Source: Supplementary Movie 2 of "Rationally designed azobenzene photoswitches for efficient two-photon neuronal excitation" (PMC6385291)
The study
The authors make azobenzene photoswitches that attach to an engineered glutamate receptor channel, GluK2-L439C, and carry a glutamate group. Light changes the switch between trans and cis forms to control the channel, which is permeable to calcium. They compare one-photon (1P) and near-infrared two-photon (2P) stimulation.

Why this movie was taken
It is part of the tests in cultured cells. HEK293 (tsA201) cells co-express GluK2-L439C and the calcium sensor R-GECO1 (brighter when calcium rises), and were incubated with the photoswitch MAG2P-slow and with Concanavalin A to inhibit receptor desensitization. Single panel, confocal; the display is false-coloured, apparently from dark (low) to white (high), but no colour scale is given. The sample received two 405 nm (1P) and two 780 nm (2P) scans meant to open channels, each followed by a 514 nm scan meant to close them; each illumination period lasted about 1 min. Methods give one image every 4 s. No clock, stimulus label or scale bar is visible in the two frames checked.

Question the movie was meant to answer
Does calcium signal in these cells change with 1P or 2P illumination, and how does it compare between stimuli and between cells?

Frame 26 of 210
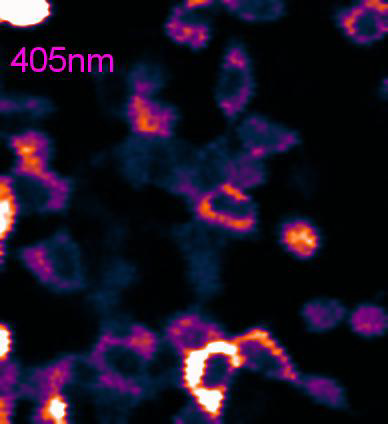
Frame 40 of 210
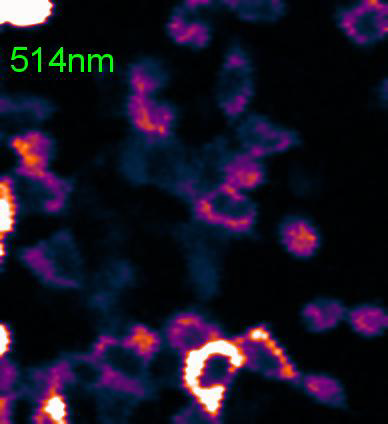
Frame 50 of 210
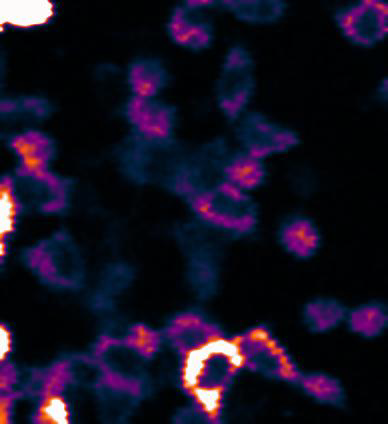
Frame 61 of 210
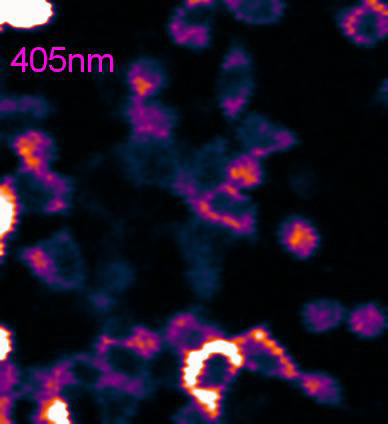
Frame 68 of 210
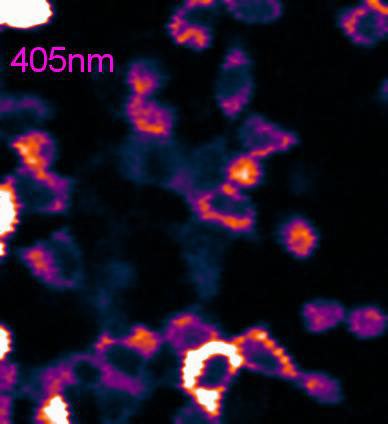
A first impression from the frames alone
A nearly silent cell ratchets up with each 405 nm cycle and holds the raised level through 514 nm light and rest. Frames show: the cell is at first hardly separable from the dim sheet beside it. It appears about 24-28 s into the first 405 nm period, stays raised after 514 nm light (frames 42-60), climbs to the display ceiling in the second 405 nm period (68-79) and holds there for more than 2 min (84-120). It loses its saturated core only around the first 780 nm/514 nm cycle. The adjoining crescent resets each time under the same light. Inference: this looks like a stepwise, memory-like calcium state rather than simple open/close control. Candidates are positive feedback from store release or store-operated entry, pump failure or early injury, switches that stay effectively cis, or constitutive leak unmasked by loading. Bleaching cannot produce a sustained rise, but the cell moving up into the focal plane could mimic it.

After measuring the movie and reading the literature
One cell stays bright after closing light
In one of ten measured light-controlled cells the calcium-sensor signal climbed in two steps, each begun under violet light, and stayed up for minutes after the light meant to reverse it; the cause is untested, and failed calcium recovery is more likely than a memory-like switch.

No test of mechanism can be run on this movie: there is no calcium-free condition, receptor blocker, store depletion, viability dye or reference fluorophore. What follows separates what is seen from what is guessed.

Seen. These cells carry a glutamate receptor channel that violet or near-infrared light should open and green light should close. The small cell beside the central crescent is present but dim at first. About 28 s into the first violet period its signal leaves baseline, rises from about 63 to 111 display units, then creeps to about 150 through green light and rest. It climbs again in the second violet period to about 240 and stays there until frame 120. The core clips, but unsaturated rim pixels hold equally well. The adjoining crescent falls back each time, so closing light worked next door. The field does not drift, and the cell's shape hardly changes across the larger second step.

Counted. Among ten hand-placed cell regions, only this one steps up and holds after both violet cycles; three, including it, hold after the second. Several others keep 67-79% of a small first response, and one cell rises during green light. Slow reversal is therefore fairly common in this dish, and not every lasting rise needs violet light. The comparable MAG movie has none by the tile test. An automatic census missed the target itself and is discarded.

Guessed. At a little under even odds, this cell failed to restore its calcium after light-gated entry. Desensitization was blocked, and the authors concede that such influx could be toxic to neurons. Lasting deregulation in a fraction of cells is known from excitotoxic neurons, and long light-gated influx injures another cell line. Against injury, the cell keeps its indicator and still responds weakly and partly reversibly to the second 780 nm scan. Thickening remains possible, particularly at the first step, where outline changes. Channels left open are possible too: the switch relaxes in about 570 s in the dark, although green light shuts the current. R-GECO1 photoactivation decays in about a second and cannot hold for minutes. A memory-like switch is not excluded but has no specific support, and the level declines later.

In print. The paper's plotted traces return close to baseline, and I found no mention of holding cells in the passages read. What is new is one example. Its use is practical: average traces can hide cells that do not recover.

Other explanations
1. Cell thickening or local axial movement (about 20%). For: no reference fluorophore; eccentricity falls during the first step. Against: shape stable across the larger second step, no field drift, pinhole at maximum, both rises begin under 405 nm.

2. Channels left open: switches still partly cis, or high expression (about 18%). For: on the receptor, MAG2P-slow relaxes in the dark with tau 570 s; several cells keep 67-79% of a small first response (x368,y320; x272,y134; x55,y262); tile retention after cycle 1 is 0.48 against 0.10 in the MAG movie. Against: green light promptly shuts the current, the crescent resets, and the target climbs rather than falls in 514 nm.

3. Positive feedback or true bistable calcium (about 7%). For: delayed onset, long hold. Against: graded, slowly declining; stores untested.

4. Spontaneous events coinciding with light (about 8%). For: the cell at x139,y82 steps up near frame 40, inside 514 nm light. Against: the target's two rises both start in 405 nm periods.

5. R-GECO1 photoactivation (about 2%). Real, but half-lives are 0.56-0.94 s. Bleaching and clipping cannot make the rise.

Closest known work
Nearest: PMC9313431 (opened by passages). Cortical neurons under excitotoxic glutamate undergo immediate or delayed calcium deregulation, stochastic between cells and reported even after receptor antagonists. Same: glutamate-receptor influx, then lasting rise in some cells. Differs: neurons, NMDA receptors, tens of minutes, no optical closing.

PMC5260891 (opened by passages): long-lived ChR2(D156A) activation kills melanoma cells over days. Same: light-gated influx injures non-excitable cells. Differs: channel, time, no single-cell steps.

PMC3586699 (opened by passages): R-GECO1 photoactivation, sub-second decay; does not fit.

PMC3604637 (opened by passages): LiGluR in neurons, reversible; no latching in the passages read.

PMC4735401 (not opened; abstract only): LiGluR toolkit, reversible.

What is left as new: a single example, in one HEK cell, of a stepwise signal rise that outlasts optical closing of a tethered-ligand receptor.

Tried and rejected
Automatic cell census: it listed 4 of 21 responders holding after cycle 1 and 2 of 22 after cycle 2, but did not list the target, so it failed its own positive control and is not used as evidence either way. Clipping as cause of the hold: rejected by the rim trace. Stage drift: rejected. Sideways entry of another cell: rejected by a stable centroid. R-GECO1 photoactivation: rejected on decay time. 'Only this cell holds': rejected; two more ROIs hold after cycle 2 and one rises during 514 nm. My earlier statement that a neighbour's hold goes with rounding: weakened, since eccentricity barely changes. Retention ratios depend on the colour map and are not calcium values.

